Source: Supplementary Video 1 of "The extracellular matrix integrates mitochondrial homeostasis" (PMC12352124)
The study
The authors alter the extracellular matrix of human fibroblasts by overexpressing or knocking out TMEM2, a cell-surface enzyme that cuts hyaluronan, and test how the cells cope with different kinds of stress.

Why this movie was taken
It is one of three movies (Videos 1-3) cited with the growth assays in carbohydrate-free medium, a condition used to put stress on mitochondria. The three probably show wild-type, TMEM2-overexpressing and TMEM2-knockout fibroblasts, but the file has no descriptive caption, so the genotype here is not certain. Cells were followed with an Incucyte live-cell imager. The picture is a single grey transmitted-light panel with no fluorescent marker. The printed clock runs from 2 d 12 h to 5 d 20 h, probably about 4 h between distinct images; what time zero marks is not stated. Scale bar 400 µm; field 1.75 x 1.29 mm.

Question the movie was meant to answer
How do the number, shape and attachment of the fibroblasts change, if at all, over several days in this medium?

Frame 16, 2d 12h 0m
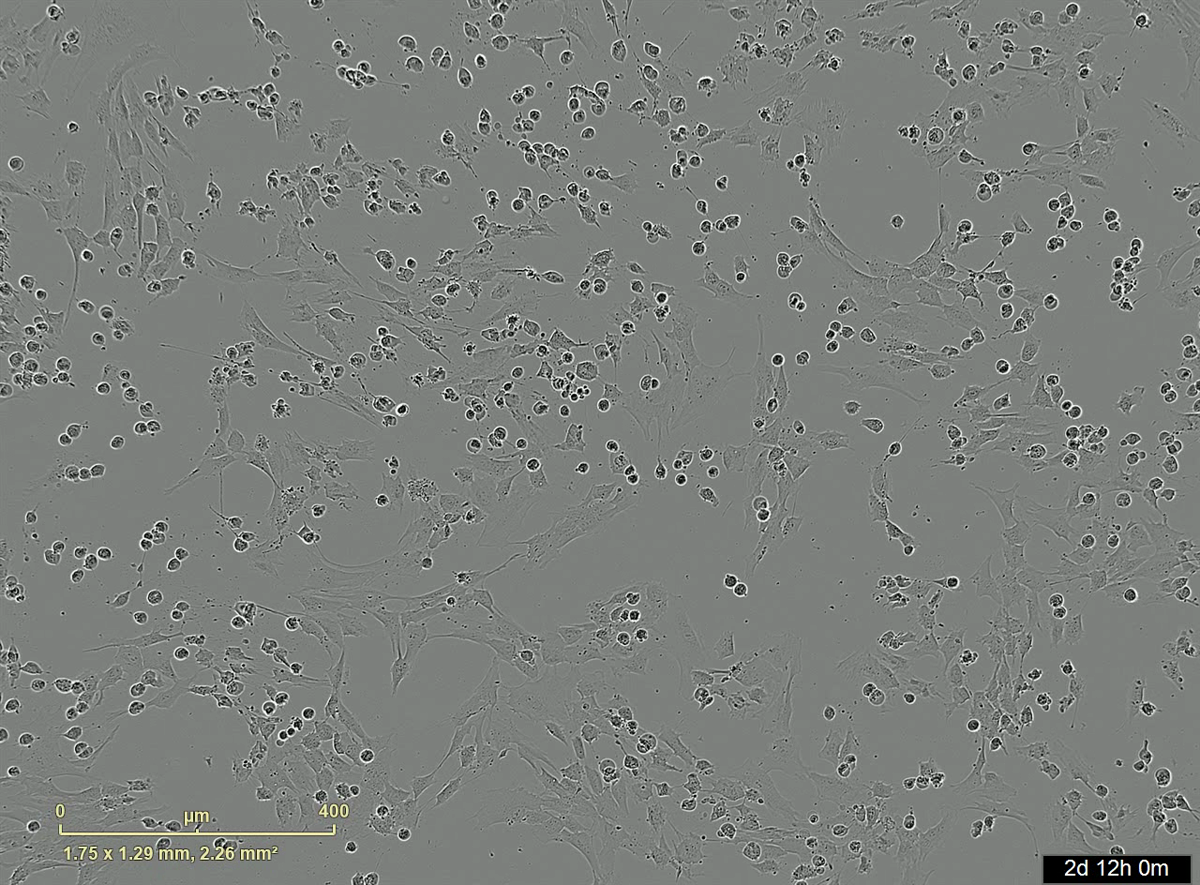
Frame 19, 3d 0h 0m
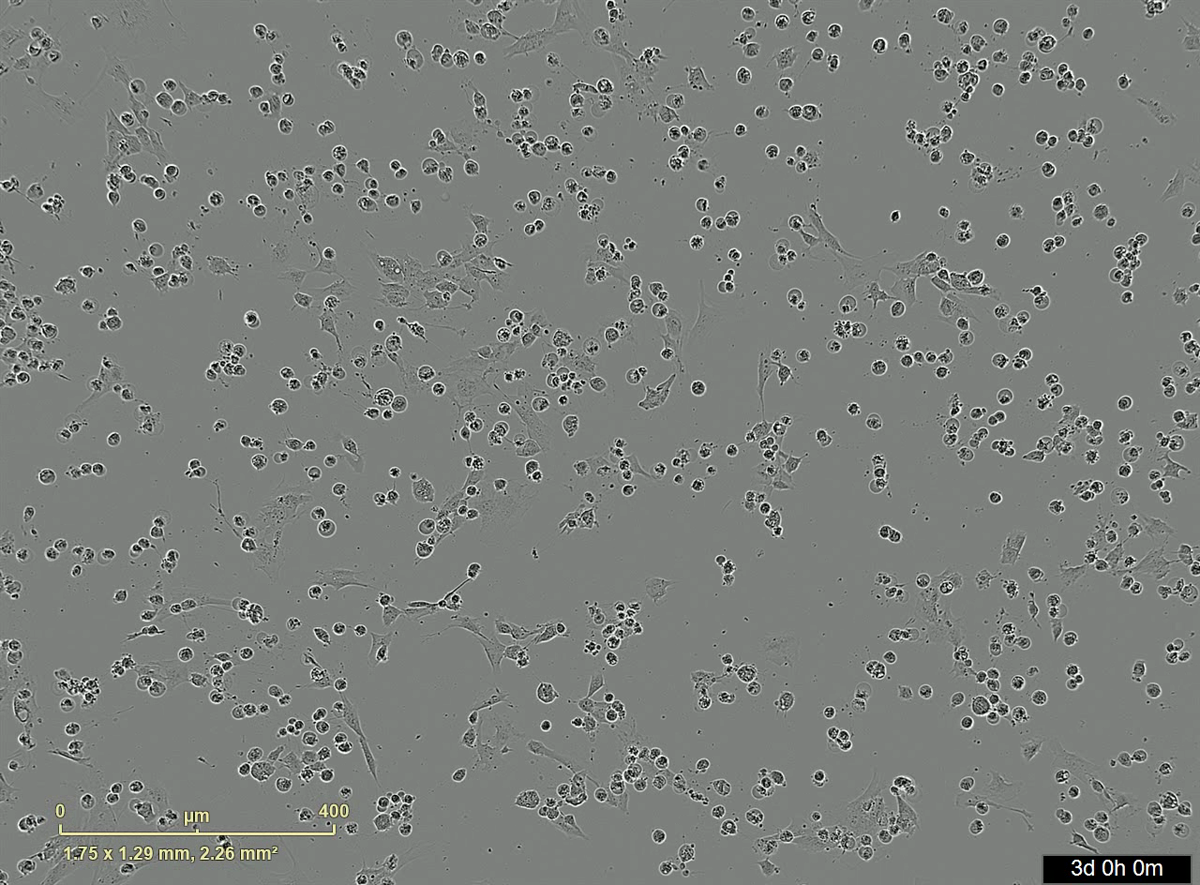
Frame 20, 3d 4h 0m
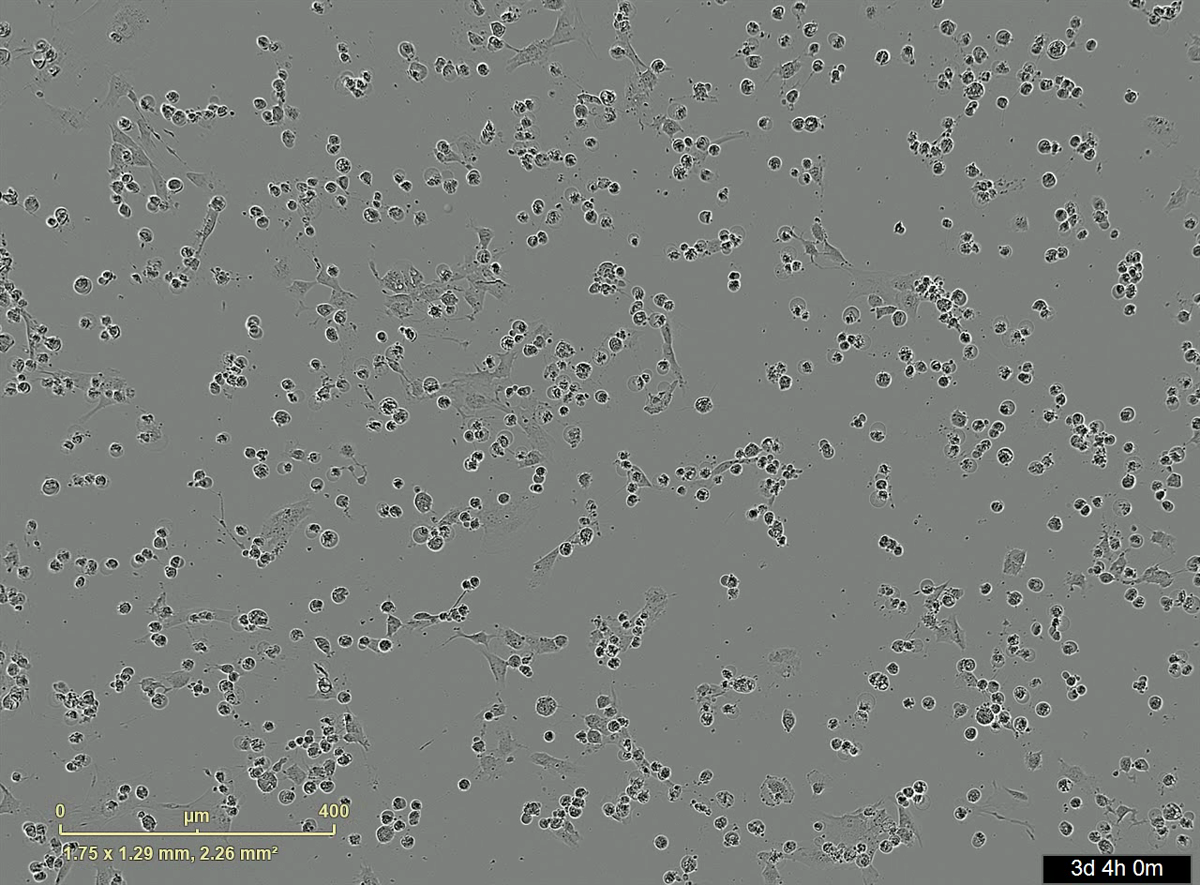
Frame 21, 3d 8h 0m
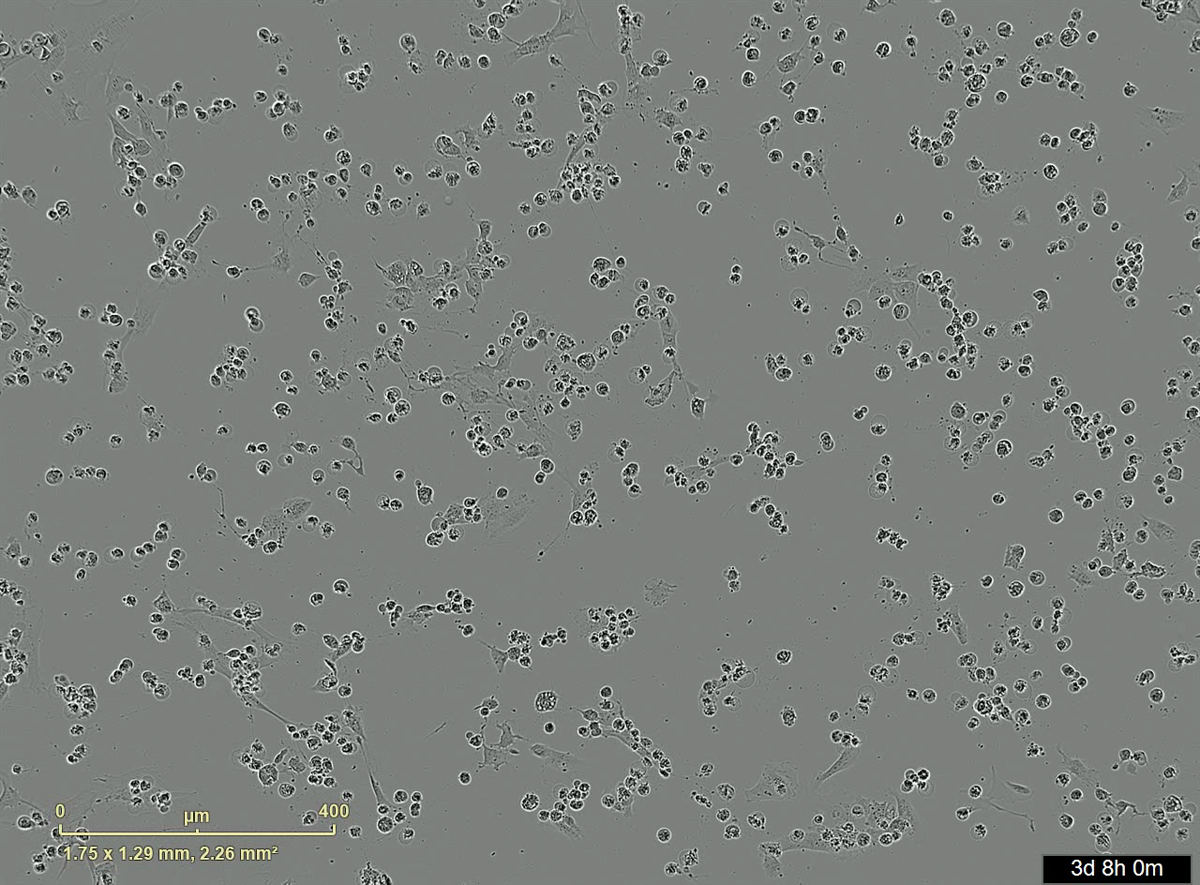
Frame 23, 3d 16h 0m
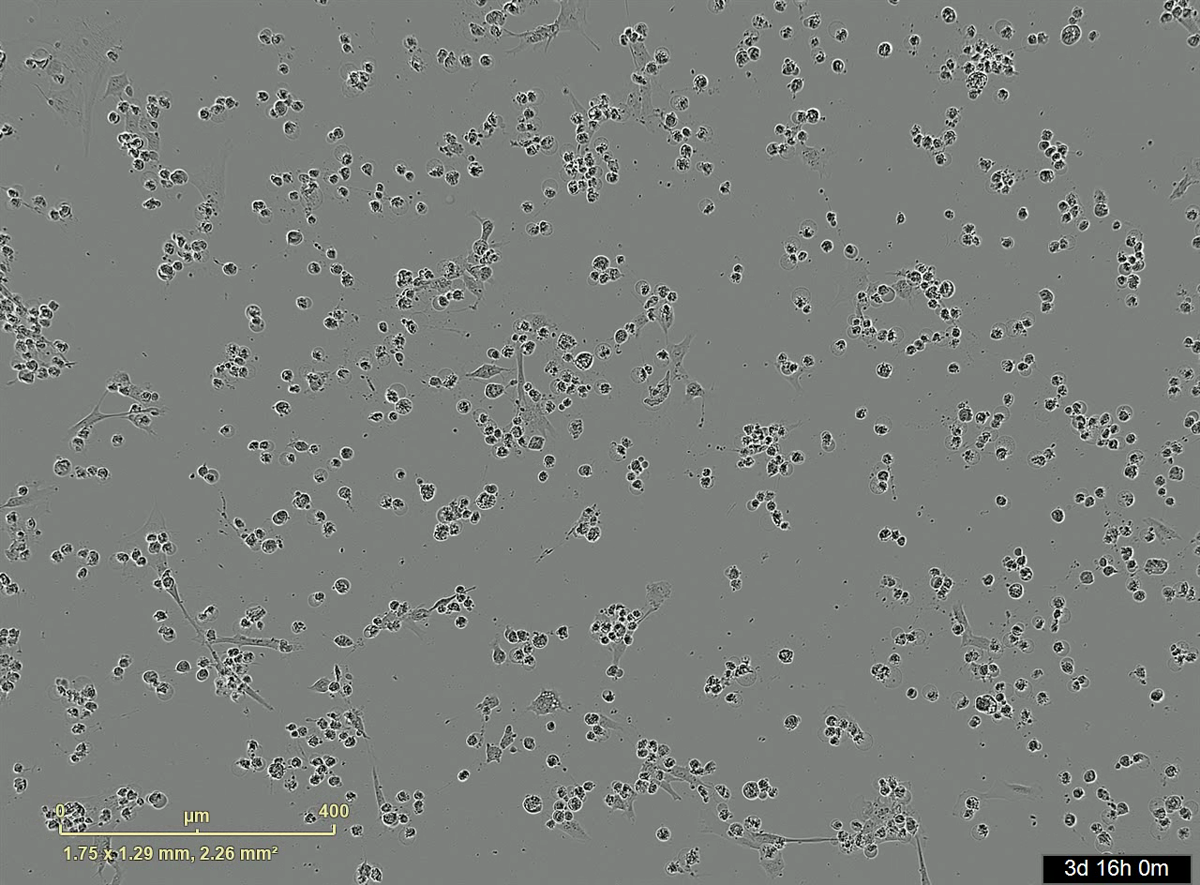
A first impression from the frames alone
About two days of spread growth, then synchronous collapse within hours. Seen: the notes put nearly all cells spread at 2d 4h, patches rounded by 2d 8h and several hundred rounded bodies by 2d 12h; most cells are round by 3d 0h. A rough texture measure falls from a little over half the field to about 20% in 8 h. Such synchrony suggests a shared threshold, such as exhaustion of a medium component or of stored fuel, or spreading death signals, more than independent cell failure. The companion movies do not collapse this way, although their genotypes are unlabelled. A medium or handling event is not excluded.

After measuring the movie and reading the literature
Sugar-starved fibroblasts grow two days, then collapse
In one movie, human fibroblasts in sugar-free medium, probably those overexpressing the hyaluronan-cutting enzyme TMEM2, grow for about two days and then mostly shrink into balls within about half a day, a rise and fall that the source paper already plots.

What could not be tested comes first: no fuel, pH, ATP or death marker was recorded, the file names no genotype, and there is one field of this condition. The cause is therefore inferred.

What is seen is clear. In 1 of 3 movies, flat fibroblasts multiply for two days and spread area rises from a fifth to half of the field. Then round bodies go from 24 at 2d 4h to 564 at 2d 16h, 84% of the eventual maximum of 644, with half appearing in one 4 h step. Brightness is steady and the image does not jump then. Total texture hardly changes at the collapse; only the measure that excludes round cells falls.

The collapse is not uniform. The first 95 round cells lie in patches, and this survives removal of the two most obvious patches (p=0.009). They are not in sparser or denser places, and no front is detectable.

The other two movies do not collapse, but Video 3 rounds partly from the same clock time and later regrows. The three courses match the overexpressor, knockout and wild-type curves of Fig 1F and the masks of S1J, so Video 1 is probably the TMEM2 overexpressor.

The paper already plots this collapse. Overexpressor confluence rises and then falls in Figs 1F, 3C, 4H and S5I, which makes an accident in one well unlikely. SDHD-knockouts fall abruptly in the same medium, and overexpressors have low respiration and mildly low ATP, so delayed energy failure is the natural reading. An exhaustion threshold is one version of it.

Some results count against a simple story. In S5I wild-type cells also fall and regrow, and the overexpressor partly regrows, so the response is graded and variable. The Fig 1F fall comes 16-20 h before the movie's. In Fig 3E overexpressors dip early and then grow. Video 1 was also the densest well at 48 h; Video 2 later exceeded its cover without collapsing, which argues against density alone but does not test it. Rounding is not proof of death: some spread cells are present at 5d 0h.

The nearest other result is delayed death of complex I-deficient patient fibroblasts in galactose (PMC6235972). The finding is real and belongs to the source paper. Only patchy onset in one field goes beyond it, with no mechanism shown.

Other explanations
1) Handling or medium change in this well: about 5%. Small shifts at frames 14-17 and repetition in published curves speak against; no log exists, and a one-well pipetting event cannot be excluded. 2) Death signals spreading between cells, as a contributor: about 15%. Early bodies are clustered, but no front is found (p=0.10) and 4 h sampling is coarse. 3) More growth using up medium sooner, alone: about 10%. Video 1 is the densest of 3 at 48 h (0.50 against 0.34 and 0.33); Video 2 later reaches 0.67 without collapse, and wild type is denser before its smaller dip in Fig 1F. May set timing; density was not varied. 4) Loss of adhesion without energy failure: about 10%. Unaltered FAK phosphorylation (S4A-E) is weak evidence against; shape cannot separate the two. 5) Independent random failure: about 3%. 6) Focus, display or splice artefact: under 1%. The cause percentages overlap (contributors), so they need not sum to 100.

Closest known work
Nearest: PMC12352124 (source, opened), same experiment and same rise-then-fall curve. What is left: single-frame counts of rounding and the patchy onset in one field. PMC6235972 (opened, passages): complex I-deficient patient fibroblasts die in a time-dependent way when galactose replaces glucose, controls grow; higher seeding density protects; viability endpoint, different medium and cells. PMC13010378 (opened, passages): glucose-starvation death of mouse fibroblasts, TCF25-dependent; no comparable collapse in passages read. PMC4764757 (opened, passages): time-lapse of disc cells, early reversible rounding on glucose loss with serum; not a delayed collapse. PMC13621968 (opened, passages; preprint): starvation-induced epithelial extrusion wave peaking at 2 h; selective. PMC7407023 (abstract only): rapid glucose-starvation death in Nrf1a-deficient hepatoma cells.

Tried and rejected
First round-body counter also counted retracted spindle cells (Video 3 over 400 late), replaced by a dark-core, bright-ring template. Raw phase correlation gave false jumps, replaced by texture-map correlation. Guess of a mid-movie medium switch at 20 h: no step in small specks, not supported. Spreading front: not found (p=0.10). Density as cause of early rounding: not found. Clustering as the product of one or two patches only: rejected. Genotype-exclusive collapse: rejected, since wild type also falls in S5I.

